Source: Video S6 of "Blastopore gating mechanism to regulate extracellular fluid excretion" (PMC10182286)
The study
The authors ask how early Xenopus laevis embryos, which have no functional muscle yet, control the blastopore, a slit-like gap at the posterior end through which the fluid-filled archenteron connects to the outside. The slit is bordered by thick bands of tissue, the circumblastoporal collars (CBCs). They combine physical perturbations with imaging.

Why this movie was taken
It is part of a test of whether adhesion between the two CBCs matters for the state of the slit. A glass bead about 130 µm across, formed on the tip of a heated glass needle, was inserted into the blastopore to force it open, then removed. The movie is a colour stereomicroscope time-lapse of one embryo in a single panel, with no fluorescent marker stated. The printed clock is in seconds, with t = 0 at bead removal; the last frame reads 8.05 sec. A title card comes first. The embryo's stage and pigmentation are not stated for this movie, and no scale bar is visible in the frames seen; the slit's long axis is about 140 µm.

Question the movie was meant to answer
What does the blastopore look like after the bead is taken out, and does its opening change over the following seconds?

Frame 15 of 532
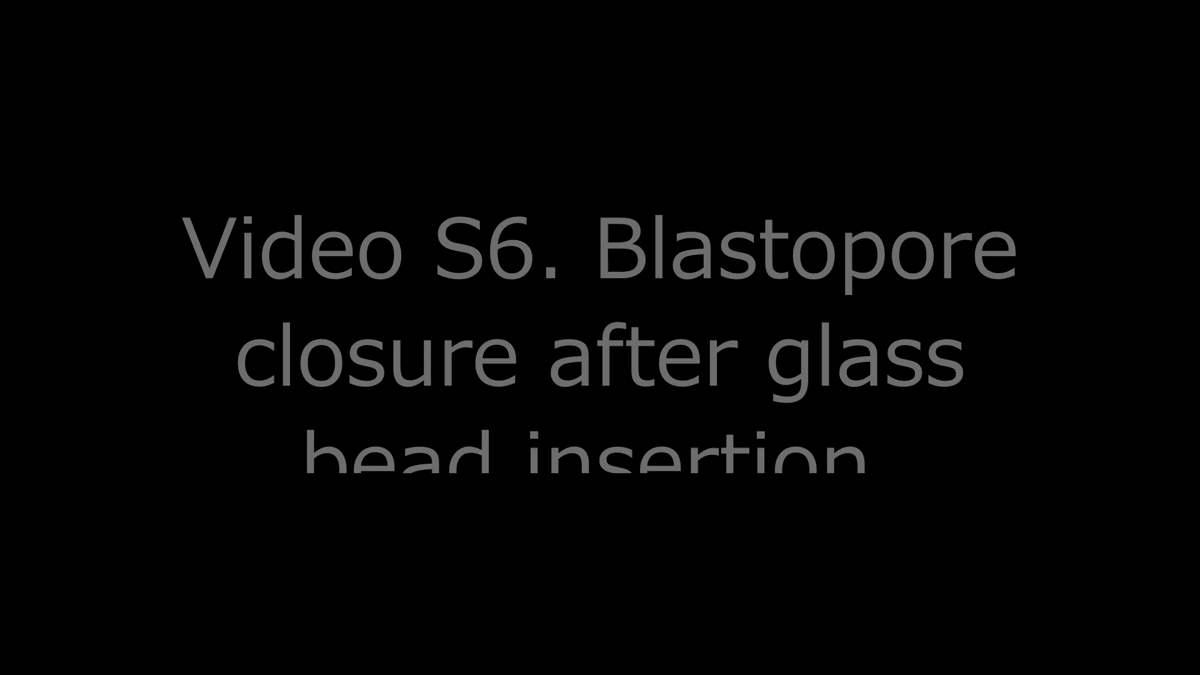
The Xenopus embryo being filmed has a blastopore reduced to a slit about 140 µm long, the posterior outlet of the fluid-filled archenteron. Two thick circumblastoporal collars border the slit, and with no functional muscle yet, they cannot work as a muscular sphincter. What could hold the slit shut is adhesion between the facing collars, actomyosin tension in their cells, or the elastic stiffness of the collars and surrounding tissue; archenteron fluid pressure would act on the slit as well. In other work on Xenopus gastrulation, convergent extension and convergent thickening of the marginal tissue generate the hoop forces that close the blastopore, over hours.

The bead, nearly as wide as the slit is long, separates the collars and should break contacts between them. If adhesion alone keeps the slit shut, it should tend to stay open after removal; if the collars are pushed together by stored stress or active tension, they should come back without it. Recovery within seconds would favour elastic or viscoelastic recoil of already tensed tissue, since cell rearrangement and new junctions usually take minutes or longer.

The embryo's state cannot yet be judged: only the title card is showing, and its word "closure" is the authors' description, still to be checked against the tissue.

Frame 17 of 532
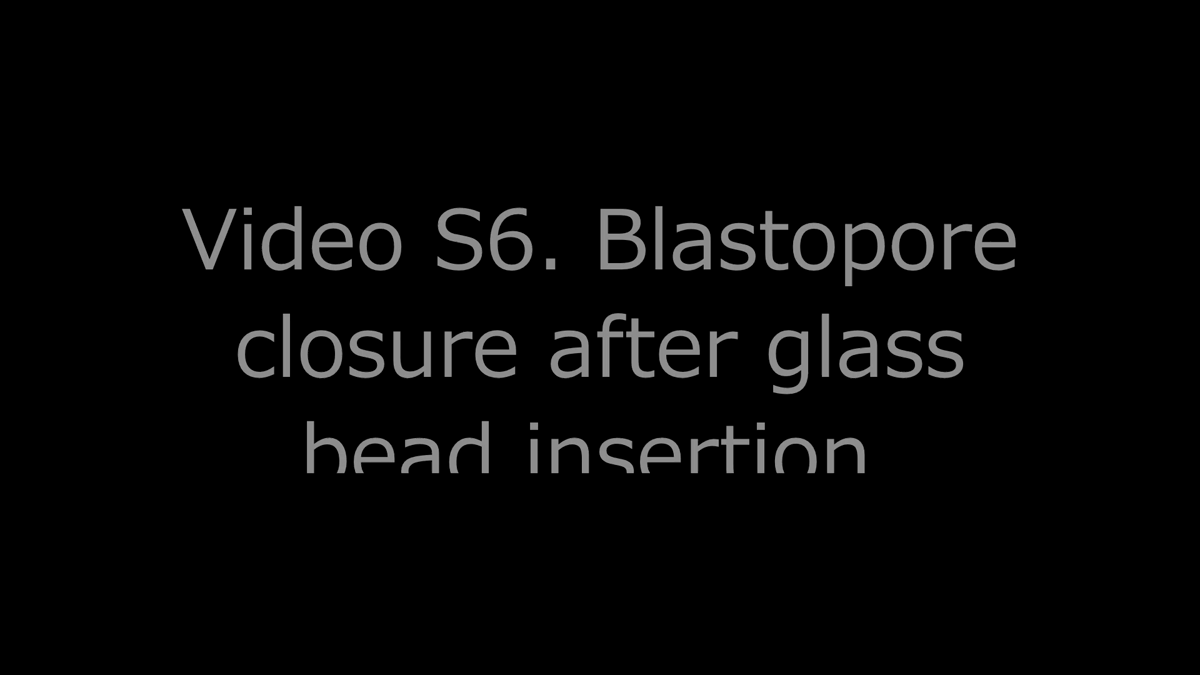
The embryo is still not in view: only the title card shows, so nothing can yet be said about the blastopore or its collars, and no biological time has passed on the experiment's own clock, which starts at bead removal.

When the tissue appears, the first frames after removal will matter most. An elastic part of the collars' recoil would probably be over in a fraction of a second, whereas a viscous part, or drag from archenteron fluid moving through the slit, would slow the approach over the following seconds. A gap that persists to the end of the roughly 8-second record would fit a need for adhesion, but also tissue that yielded while stretched around the bead, so it would not by itself single out adhesion.

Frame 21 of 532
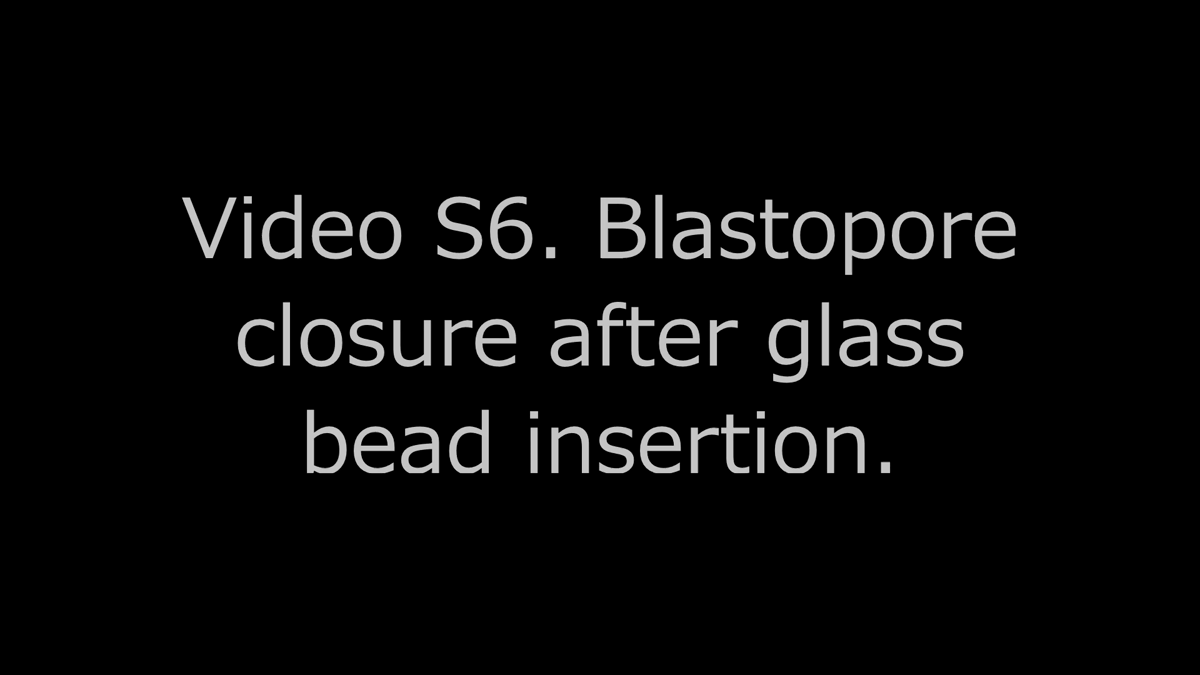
The blastopore and its collars are still out of view behind the title card, so this interval adds no evidence about how the slit responds to losing the bead, and the experiment's clock has not yet appeared.

One limit on the coming test is worth adding. If the collars do come back together, their speed alone will not separate passive elasticity from actomyosin tension that was already present, because both can release within seconds. Telling them apart would need a perturbation of contractility. Closing would also not show that the collars had re-adhered: in other cells, first cadherin contacts can form within seconds but strengthen over minutes, and collars merely pressed together would probably look the same from outside.

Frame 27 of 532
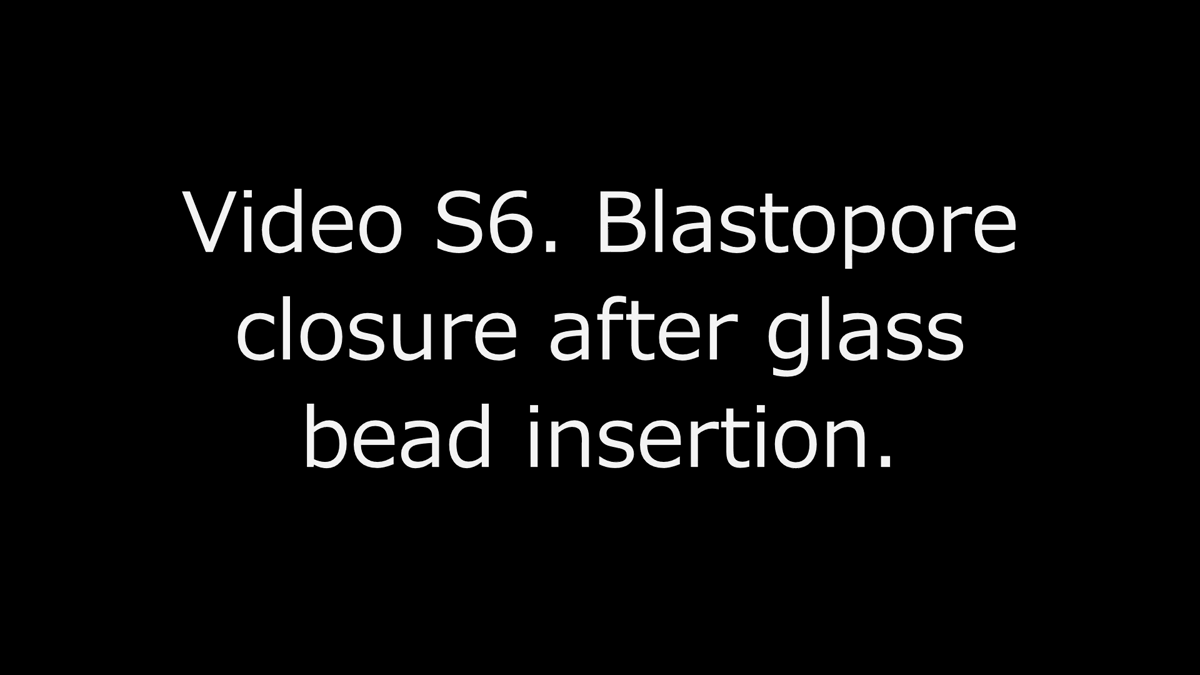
The blastopore and its collars remain hidden behind the title card, so this interval shows nothing of how the slit responds to bead removal, and the hypotheses set out earlier stand untested.

One further point will matter when the tissue appears. Archenteron fluid may influence the slit in either direction: fluid under pressure would tend to push the collars apart as it leaves, whereas fluid lost around the bead or during its withdrawal would lower that pressure and could make closing easier. A slit that closes could therefore partly reflect a drained archenteron rather than the collars' own mechanics, and a surface view probably cannot measure that pressure.

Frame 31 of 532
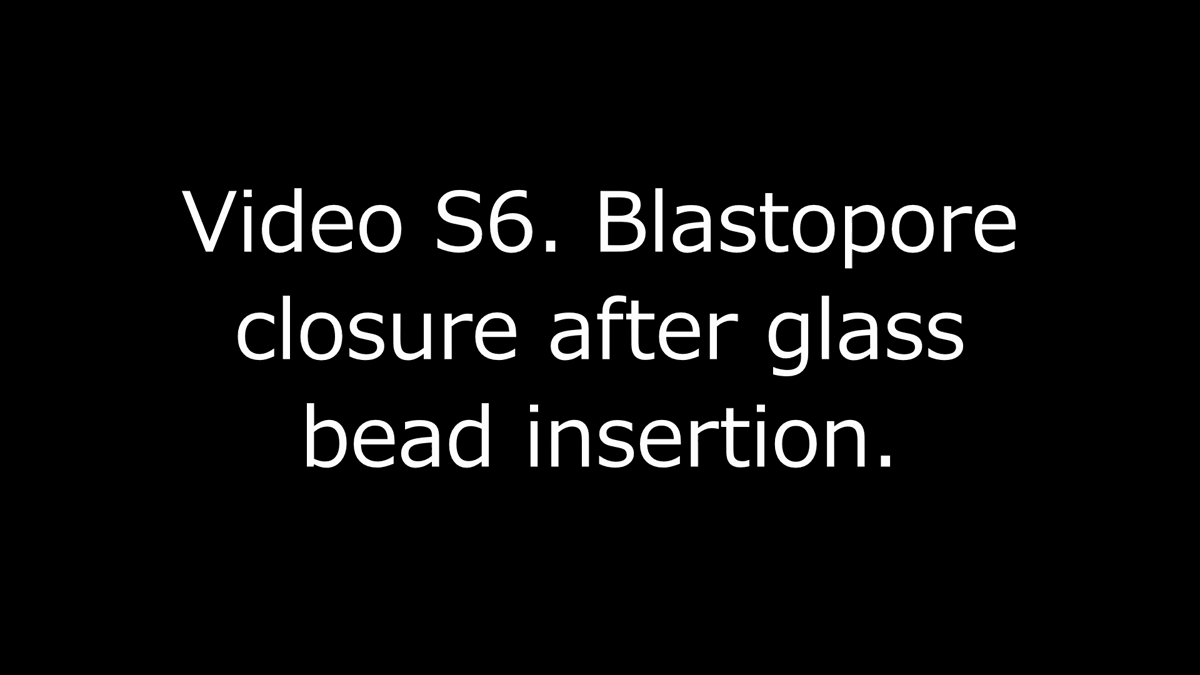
The blastopore and its collars are still hidden behind the title card, so this interval adds no evidence about how the slit behaves once the bead is out, and none of the proposed mechanisms gains or loses support.

When the embryo appears, the shape of the opening could be as informative as its width. A gap that narrows across its short axis while keeping its length would suggest that the two collars are pushing toward each other, whereas a rounded hole shrinking evenly from all sides would fit tension distributed around the whole rim. Neither pattern would be decisive, because a roughly spherical bead probably stretches a slit unevenly, most across its width, and the recoil may simply retrace that deformation.

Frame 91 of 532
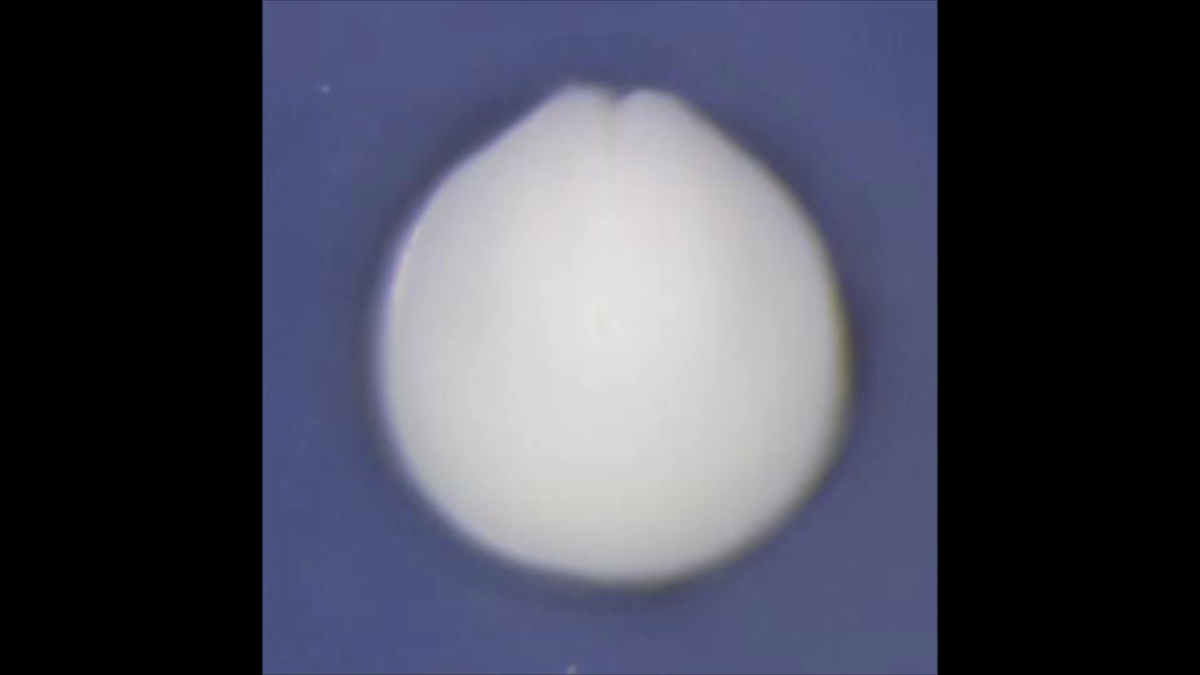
The embryo is now in view, probably a neurula seen from its posterior end, with its blastopore closed or nearly so. A faint, short mark near the centre of the facing surface, roughly 85 µm long if the embryo is about 1.2 mm across, is probably the closed slit, with the circumblastoporal collars pressed together on either side. The two rounded swellings that meet at a notch on the margin are more likely neural folds, whose groove runs inward along the dorsal midline toward that mark; so faint a mark could still be ordinary surface texture. The pale surface suggests an albino embryo or yolk-rich, lightly pigmented tissue.

Neither bead, needle nor clock is visible, so this is probably the resting state before insertion and supplies the baseline: the collars lie close together without muscle. Contact alone does not reveal whether adhesion, tension or tissue stiffness holds them there, and no recoil has been shown.

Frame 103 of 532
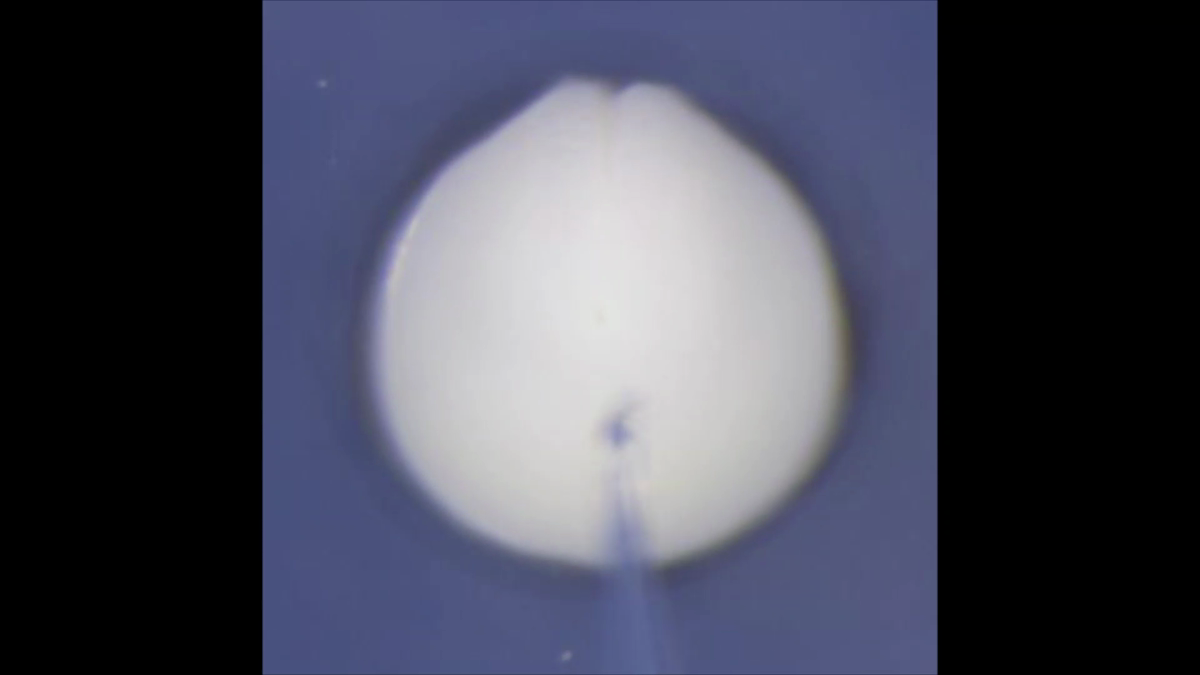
The embryo is still mechanically undisturbed: the glass needle and its bead advance from the ventral side toward the middle of the facing surface, while the embryo's outline and the notched ridges keep their shape. The small shift of the whole embryo is shared by nearby debris, so it is not a tissue response.

The needle is heading for the faint, short mark near the centre, which supports reading that mark as the blastopore seen almost face-on and the notched ridges as neural folds flanking the dorsal midline. The same study's film of forces opening the slit shows a nearly identical posterior view labelled stage 18, with the slit at the centre, so this embryo is probably at a similar stage.

If so, the resting collars are closed to a barely visible slit, and the archenteron has not yet been breached by the bead. This is the baseline for the later recoil; it still does not separate adhesion from tension or stiffness.

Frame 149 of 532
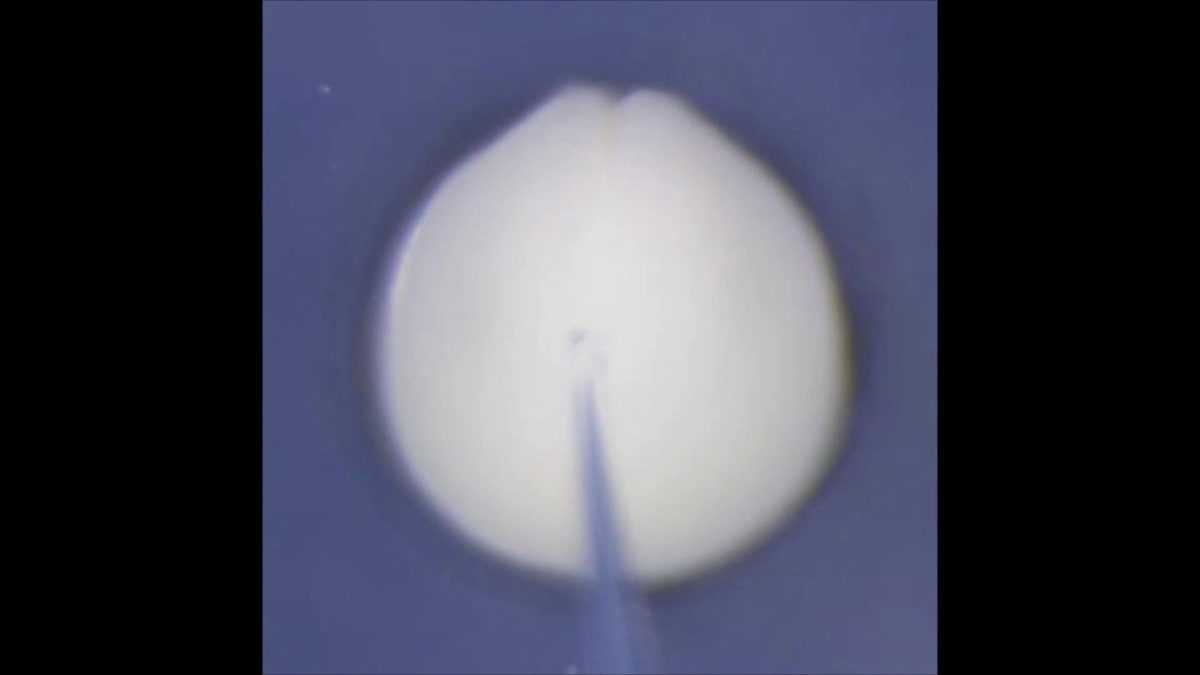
The embryo still shows no visible response: its collars have not parted, its outline is undented and the neural-fold-like ridges keep their form. The slight shift of the whole embryo is roughly matched by nearby debris, so it need not mean that the bead is pushing on the tissue.

The bead first overshoots sideways, then settles about half its own width from the faint central mark, which supports reading that mark as the blastopore, although entry has not yet confirmed it. As the needle sharpens, the bead's dark refracted spot fades, probably because the bead is being lowered toward the embryo's surface. It may be touching the collars, but partial entry cannot be excluded, because a clear bead over pale tissue gives little contrast.

Even light contact would probably indent the collars before separating them. Without a visible gap or rim displacement, there is no evidence yet that contacts between the collars have been broken or that archenteron fluid has escaped.

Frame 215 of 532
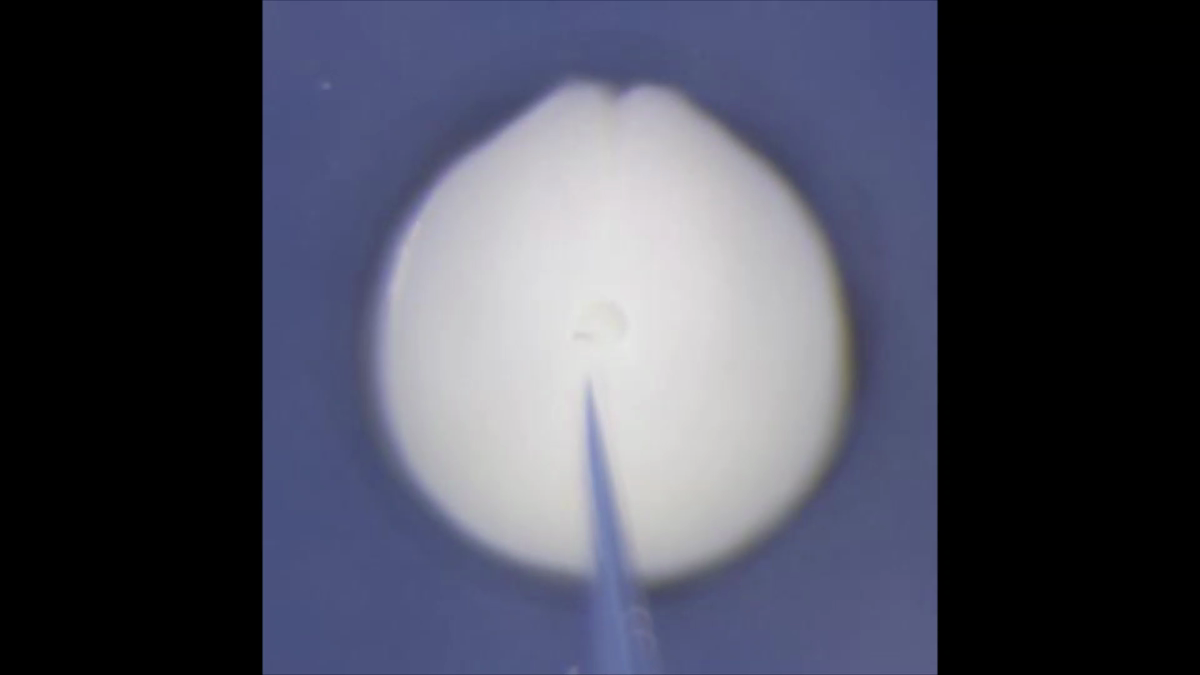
The collars are probably now meeting the bead at the embryo's surface, but nothing shows them parting yet. A pale disc about a tenth of the embryo's width, close to the expected 130 µm, becomes clear ahead of the sharpening needle tip and shifts with it, so it is the bead rather than an open blastopore. It now lies directly over the place where the faint resting slit was seen, hiding it, and may be resting on the slit or starting to wedge in. Meanwhile the embryo's outline and the neural-fold-like ridges stay put, so any deformation is local, as expected if soft tissue yields only around the bead.

The small dark mark beside the disc moves with the needle, so it is probably light refracted by the bead; it is distinct from the resting slit, which was visible before the bead arrived.

No clock is running, so the recoil test has not begun. Clear archenteron fluid could be leaking unseen, and with the bead in place adhesion and tension cannot be separated.

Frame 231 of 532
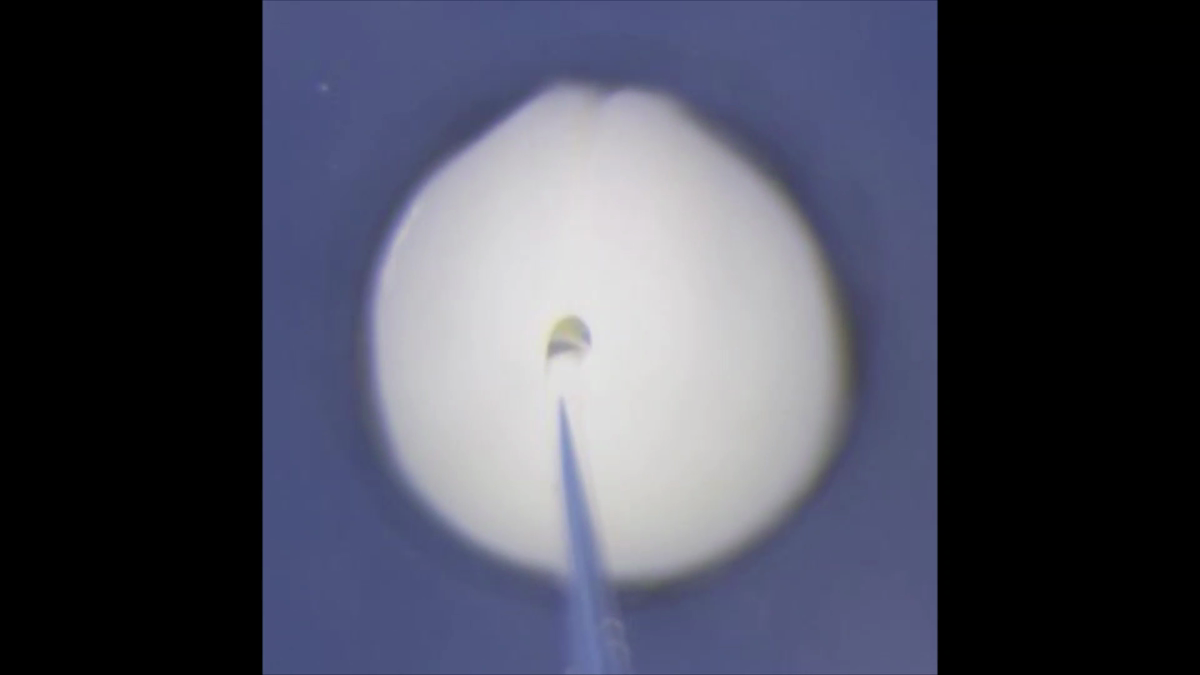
The bead is probably now entering the blastopore and wedging the collars apart. Its pale disc has been lying over the slit; at the end of this interval the disc is abruptly replaced by a dark-edged, arch-shaped patch nearly as wide as the bead, as expected if the bead drops between the collars and is seen against the shadowed archenteron entrance instead of the pale surface. Because a clear bead also refracts its surroundings, the patch cannot be measured as a gap, and a change of depth or tilt alone is a less likely alternative.

The embryo is also coupled to the bead: as the needle moves sideways, the notched ridges follow over roughly half that distance while the debris stays still. The embryo is being tugged or slightly rolled, as expected if the bead grips tissue, and the remaining motion must be local stretching or slip. The ridges and outline otherwise hold, so any opening is local.

If the bead has entered, contacts between the collars are probably breaking about now. It has not left and no clock is running, so neither persistent opening nor recoil has been shown.

